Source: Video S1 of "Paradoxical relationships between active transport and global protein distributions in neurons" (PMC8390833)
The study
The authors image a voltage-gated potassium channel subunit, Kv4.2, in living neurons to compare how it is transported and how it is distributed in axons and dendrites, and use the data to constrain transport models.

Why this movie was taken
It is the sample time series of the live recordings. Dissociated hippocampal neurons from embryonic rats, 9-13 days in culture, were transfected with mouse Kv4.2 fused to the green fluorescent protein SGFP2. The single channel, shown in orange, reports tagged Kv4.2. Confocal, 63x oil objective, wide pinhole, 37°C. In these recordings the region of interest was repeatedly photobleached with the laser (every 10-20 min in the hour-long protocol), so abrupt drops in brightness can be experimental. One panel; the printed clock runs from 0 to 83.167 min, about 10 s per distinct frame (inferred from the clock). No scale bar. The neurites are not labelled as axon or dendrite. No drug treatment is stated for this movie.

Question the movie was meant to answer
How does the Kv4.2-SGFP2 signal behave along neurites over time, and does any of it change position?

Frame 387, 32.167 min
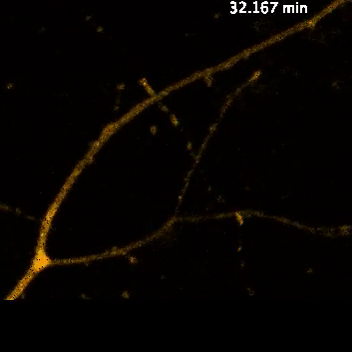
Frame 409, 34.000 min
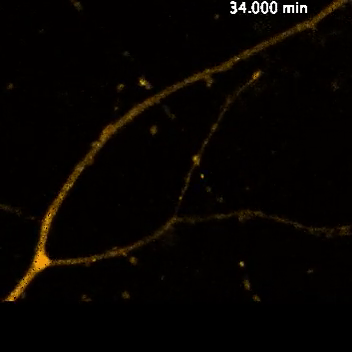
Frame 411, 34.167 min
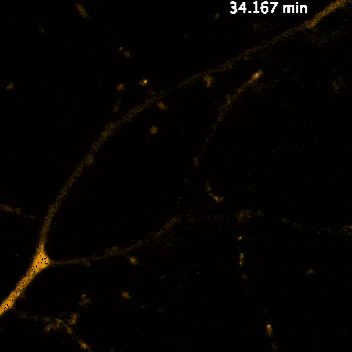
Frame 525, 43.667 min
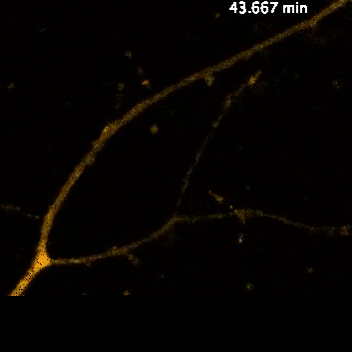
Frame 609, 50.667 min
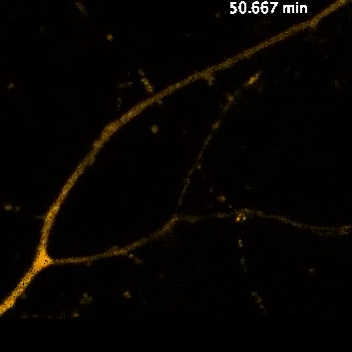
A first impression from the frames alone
Carriers stop repeatedly where the crossing process meets the arbor. Frames: carriers wait just beyond the thick daughter (about 28-31 and 62-67 min), where the path overlaps the ascending branch (about 33-34 min), and at the extension (about 72-73.8 min and at the end). All three stops lie at or beside crossings with the labelled arbor. Known: in axons, cargo often pauses at boutons and branch points. Inference: these may be en passant contacts or varicosities that capture Kv4.2 carriers, or places where crowding or geometry stalls motors. Overlap with the arbor could also make carriers seem to linger.

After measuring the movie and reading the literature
Cargo pauses are not tied to crossings
Fluorescent potassium-channel cargo does pause along a thin nerve fibre, but about half of the pauses lie far from any place where the fibre crosses a labelled branch, and only one of the three crossing zones shows even a hint of extra stopping.

What is missing comes first: no synaptic or microtubule marker exists for this movie, and the paper's other movie offers no comparable crossing. The cause of pausing is therefore untested, and everything below concerns one process in one movie.

A faint process, probably an axon but unlabelled, crosses a bright Kv4.2-filled arbor three times. Carriers run along it in both directions. The first reader saw them wait near the crossings and proposed capture by contacts or crowding.

The waits are real. A carrier parks at 28.0-30.5 min, another on the ascending branch at 33-34 min, another beside the thin daughter from 71.6 min. Two need correcting. The first lies 10-13 um from the thick daughter, and later ones about 8 um away, where the process gives off its own side branch. The ascending-branch stop is cut short by a laser bleach, so its length is unknown.

The link to crossings as a class is not supported. Of 23 traced stops, 12 lie more than 10 um from any labelled crossing, and none at the ascending crossing, where 0 of 10 passages were slow. The brightest carrier halts twice for about 40-45 s on free process, then crosses all three branches within 2.7 min, slowing only about 30 s around the thick one.

Some results go the other way. Seven of 23 stops fall on overlaps where 3.4 are expected by length (p = 0.041). The excess is not significant once we allow for where carriers travel (p = 0.11), and it vanishes at other thresholds. It sits mostly at the thin daughter, with 5 stops and 5 of 10 slow passages. The process bends sharply there, so bend and crossing cannot be separated. Dwell density within 35 px is raised in one shift test (p = 0.017).

Our preferred account is pausing along the process with some recurring local sites. The recurrence itself is only moderately secure: it is clear at a low detection threshold, borderline at the middle one, and untestable with six stops at the high one. Long-resident puncta add to the impression.

The source paper measures stall fractions and shows stationary streaks, but for this movie plots only the thick dendrite (Figs 3, S1, S2, S7). Repeated pausing at predefined axonal sites is already established for presynaptic vesicles (PMC3103415), and stationary channel puncta for Kv1.2 (PMC2915926). What would be left as new is small.

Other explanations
1. Capture by contacts at labelled crossings. For: thin zone, 5 of 23 stops and 5 of 10 slow passages. Against: 0 of 23 stops and 0 of 10 slow at the ascending crossing; 12 of 23 stops far away. About 15% for crossings in general; a contact at the thin daughter alone stays open, and there the crossing cannot be separated from the bend. Unlabelled partners are invisible, so synapses elsewhere are not excluded.
2. Overlap with the arbor. For: before subtraction a spot is detected at s = 126 in about 0.88 of frames, and that is arbor. Overlap also lowers contrast and could hide or fake stops. Against: after subtraction stays at 33.0-34.0 and 71.6-74.9 min remain. About 25% as a contributor.
3. Geometry (junctions, bends). For: sites 105, 248, 280 coincide with a junction, swelling or bend. Against: matched by eye, not tested against random positions; s about 324 has no evident junction. About 45%.
4. Long-resident puncta rather than arriving carriers. For: s = 105 and 248 are occupied for tens of minutes; recurrence weakens when only traced moving carriers count. Against: arrivals and departures are seen at 105 and 280. About 40% as a contributor.
5. Chance: stops spread at random and three crossings happen to lie near some. For: exposure p = 0.11-0.93 for overlap stops. Against: clustering at threshold 18, p = 0.005. About 30%.
Rivals overlap; figures do not sum to 100%.

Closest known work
Nearest, PMC3103415 (opened): synaptic and active-zone transport vesicles pause repeatedly at shared, predefined axonal sites. Same: recurrent pause sites. Differs: presynaptic cargo, many axons, simulated controls. Left as new: only that Kv4.2 carriers on one unlabelled, putative axon may do likewise.
PMC2915926 (opened): Kv1.2 puncta in hippocampal axons move both ways, most are stationary, after pre-bleaching. Differs: Kv1.2; no map of stop sites in the passages read.
PMC7873188 (opened): synaptic vesicle precursors pause at microtubule ends in C. elegans; candidate mechanism, untested here.
PMC6669925 (opened): lysosomes stall at actin patches near shaft synapses in dendrites, with shifted-mask control. Differs: dendrite, lysosome.
PMC11234195 (not opened; abstract): vesicle turning at an axonal branch point.
PMC3862581 (not opened; abstract): axon-dendrite crossings and synaptic clustering; wiring, not transport.

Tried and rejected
- Crossing enrichment with random and shifted crossing triplets at three radii: mixed, one of six dwell tests below 0.05.
- Overlap stops against length and against carrier exposure at three thresholds: one of six all-overlap tests below 0.05, gone after exposure correction.
- Repeat-site clustering of moving-carrier stops: significant at the low threshold, borderline at the middle, absent with 6 stops at the high one. My first version stated recurrence too firmly.
- My first version said the brightest carrier passed without slowing; frame-by-frame positions show two halts of about 40-45 s on free process and a slowing of about 30 s around the thick crossing.
- Raw occupancy at overlaps: rejected, it detects the arbor.
- Automatic tracks break long runs and can join neighbouring spots; counts are approximate.
- mmc3 as replicate: no usable crossing.

